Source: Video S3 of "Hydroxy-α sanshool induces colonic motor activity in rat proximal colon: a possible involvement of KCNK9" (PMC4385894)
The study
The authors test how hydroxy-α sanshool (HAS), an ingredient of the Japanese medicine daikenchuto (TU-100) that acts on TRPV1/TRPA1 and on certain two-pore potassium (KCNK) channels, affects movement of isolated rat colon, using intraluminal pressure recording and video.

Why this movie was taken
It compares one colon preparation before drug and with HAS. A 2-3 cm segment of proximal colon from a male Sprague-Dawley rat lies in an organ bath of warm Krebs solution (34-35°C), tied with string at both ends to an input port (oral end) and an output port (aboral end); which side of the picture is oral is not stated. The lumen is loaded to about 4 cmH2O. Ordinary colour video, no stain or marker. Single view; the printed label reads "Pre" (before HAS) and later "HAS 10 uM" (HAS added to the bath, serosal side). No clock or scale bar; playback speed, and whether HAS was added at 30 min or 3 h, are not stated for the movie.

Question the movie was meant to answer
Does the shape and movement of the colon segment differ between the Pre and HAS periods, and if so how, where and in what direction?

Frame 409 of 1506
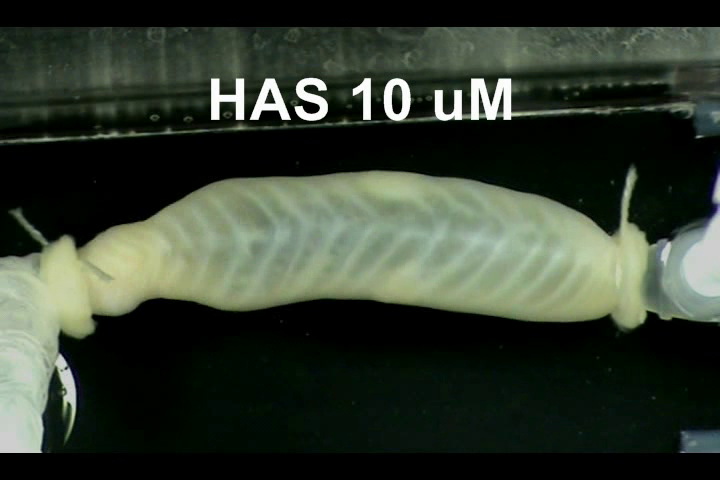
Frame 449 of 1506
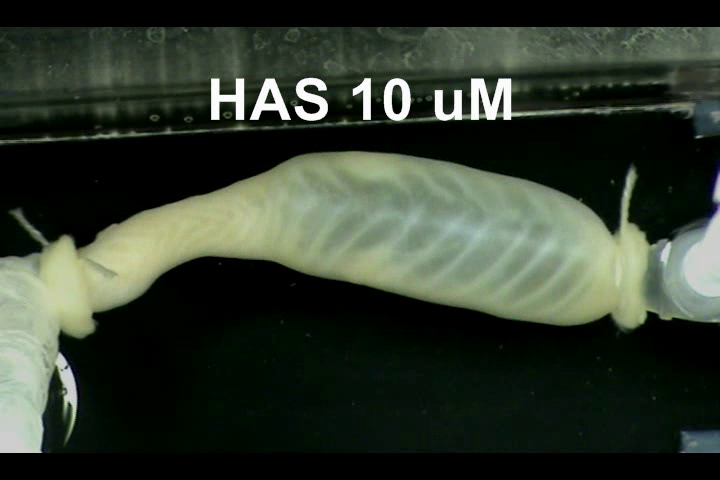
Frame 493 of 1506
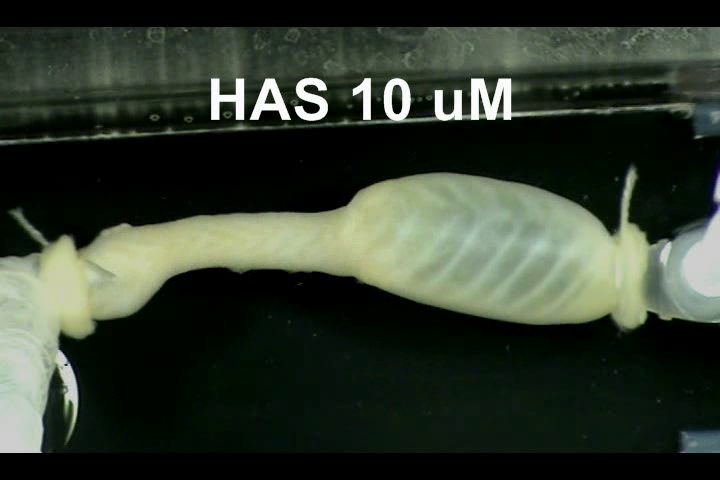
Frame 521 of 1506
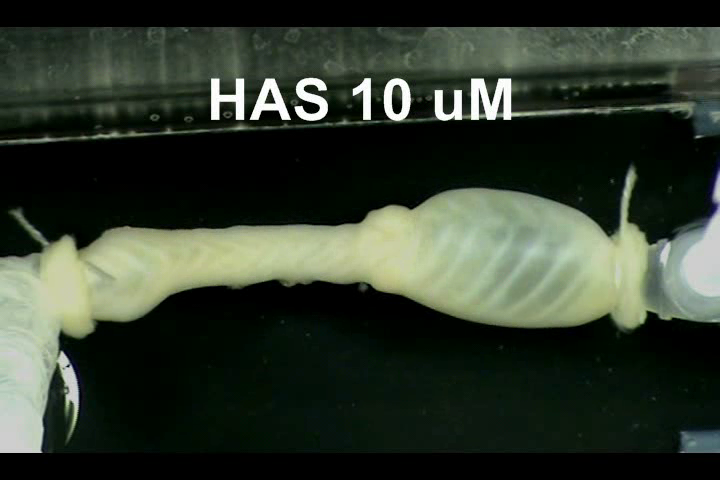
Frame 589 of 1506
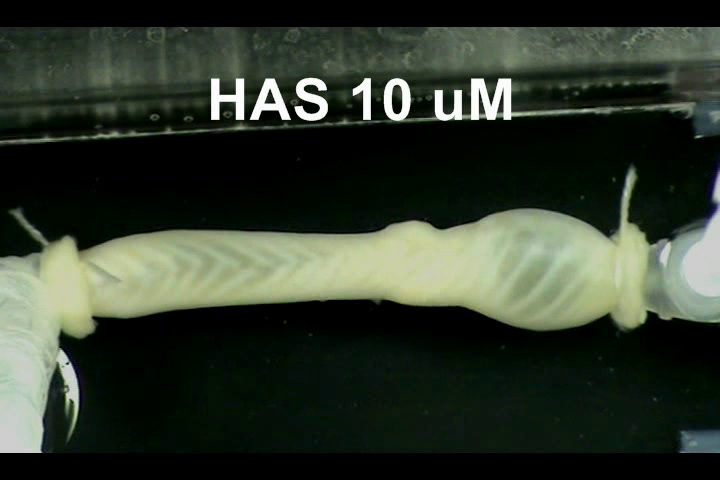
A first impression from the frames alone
Late release, rather than deeper squeezing, turns a mixing ring into an expelling contraction. Seen: in the wave under way at HAS addition, the wall behind the front reopens by frames 172-237. A two-chamber shape forms and fluid returns through the ring. In the first wave begun under HAS, the neck is only slightly narrower (about 40% of chamber width against a little under half). It stays closed over half the colon, however, and about half the volume leaves. Late release recurs in the next wave. Inference: the main change is when the tail of the wave relaxes. Without a refilling chamber behind, backflow has nowhere to go. This could be a general switch between mixing and propulsion, set by repolarisation or inhibitory-nerve timing. KCNK block delaying repolarisation is one candidate, but it is untested here.

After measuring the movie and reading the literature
Late reopening does not explain most colon emptying
After the drug, the squeezed part of one rat colon does stay shut longer, but in both drug waves the squeeze also travels several times faster and goes deeper further along, and most of the fluid has left before the longer closure could matter.

Tests that came out mixed or could not be run come first. There is no second HAS movie, no outflow meter and no manipulation of release alone. Across the other movies closure time has no consistent relation to outflow: none among six untreated waves (rho 0.09), strong among five bethanechol waves (rho 0.97), where starting volume and depth change too. Bethanechol speaks for the first reader and against a simple speed-and-reach account.

What was seen is partly right. Around HAS addition one wave (W0) is a narrow ring moving from the oral end while the wall behind it reopens. The next two waves (W1, W2) leave a long closed tube. W1's outer volume falls from 1.00 to 0.505, against about 0.08 lost in W0. The wall stays shut longer in 2 of 2 HAS waves, at every position tested.

The explanation does not hold as stated. First, the front is faster over the oral half: 150 px takes 159 frames in W0, 36 in W1, about 9 in W2; W1 then slows, so its whole-length gain is only 1.6-fold. Second, both HAS waves are deeper in mid-colon, 53-68 px against 74-84 px at x=320-380; similar necks occur only near the oral end. Third, order in time. When each point had been shut as long as in W0, a median 69-83% of W1's loss and 90-99% of W2's was complete, depending on threshold. Two exceptions, 39% and 21%, lie beside the tie. Late release cannot cause loss that precedes it, but may protect a minority of W1's outflow: remaining fluid runs back orally when the wall opens at 601-640.

The shape is not specific to HAS: three bethanechol waves and one capsaicin wave also form long closed zones and lose 30-60%. Cause is untested here. In the paper tetrodotoxin abolishes the pattern and KCNK involvement is called unclear.

The paper already names the change, RPMC to long-distance contraction, with this movie in Fig. 1B and steep HAS fronts in its maps. PMC3618275 already states that the rat long-distance contraction is not a ring because the colon stays contracted behind the front, expels content and refills by backflow. What remains new is the order of closure and volume loss in one movie.

Verdict: late release is real here and belongs to a known motor pattern. That it, rather than depth or speed, turns mixing into expulsion is not supported.

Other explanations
1. Late release is the main switch (first reader), about 12%. For: longer closure in 2 of 2 HAS waves; reflux at 601-640 once the wall opens; S2 rho 0.97 (n=5); capsaicin wave closes 94 frames and loses 30%, the earlier wave 43 frames and 7%. Against: timing in both HAS waves; S1, six untreated waves, closure time against outflow rho 0.09 (front slowness -0.87, n=5, P=0.054; depth -0.71; reach 0.62). S2 is confounded: its two non-emptying waves start from about half volume and are shallower.
2. Deeper squeezing is the main change, about 20%. For: mid-colon depth in 2 of 2 waves; depth tracks outflow in S2 (-0.90) and in direction in S1. Against: the oral end of W0 is nearly as narrow without emptying.
3. Late reopening is partly a result of emptying, about 50% as a contributor. For: the wall stays under 90 px long after W2. Against: fluid remained in the aboral chamber until 601 in W1.
4. Spontaneous variation or added stretch, about 10%. For: untreated c6 in S1 loses 34%. Against: W1 and W2 lose about half their starting volume (0 of 6 S1 waves do), and pressure is dose dependent against vehicle.
5. KCNK block delaying muscle repolarisation: untested and unlikely as a direct muscle effect. KCNK9 is mainly neural, tetrodotoxin abolishes the HAS pattern, and the authors call KCNK involvement still unclear.

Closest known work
PMC3618275 (opened by word search), the nearest: rat colon LDC 'was not a ring contraction since the colon remained contracted following the propagating front'; it expelled content to the outflow reservoir, then relaxed with fluid flowing back. It tabulates duration, relaxation, velocity and diameter change; tetrodotoxin and L-NNA abolished LDCs. Same: sustained tail, outflow, late reflux. Differs: no HAS; its relaxation starts distally, whereas here the first release starts orally, then a general refill at 601-640.
PMC11101669 (opened by word search): RPMCs are 'propagating ring contractions without the sustained component of the LDC', slower and shorter. Yeast extract lengthened LDCs (34 to 66 s) and their reach at unchanged amplitude while slowing them, so duration and speed can separate; fluid output was not reported in the passages read.
PMC4385894 (source, opened).
PMC10703907 (opened by word search): mouse small intestine, discharge timed to contraction phases; no ring/sustained comparison.
PMC5307310 (not opened; abstract).
Left as new: only the frame-by-frame order of closure and volume loss in one HAS movie.

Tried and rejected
Splice at the label change: rejected, the jump at 94-109 is the pipette. Two segmentations clipped the top of the bowel and were refitted. Other-movie volumes use a colour mask and squared width, with passing occlusions interpolated. Front fits for c4 (negative) and b4 (zero) were judged failed and left out of the slowness ranking, which favours no reading strongly at n=4-5. Frames were not converted to seconds (S3 has no clock), so frame counts are not pooled across movies. Tests that could not be run: a second HAS colon, measured outflow, or a manipulation of release alone.

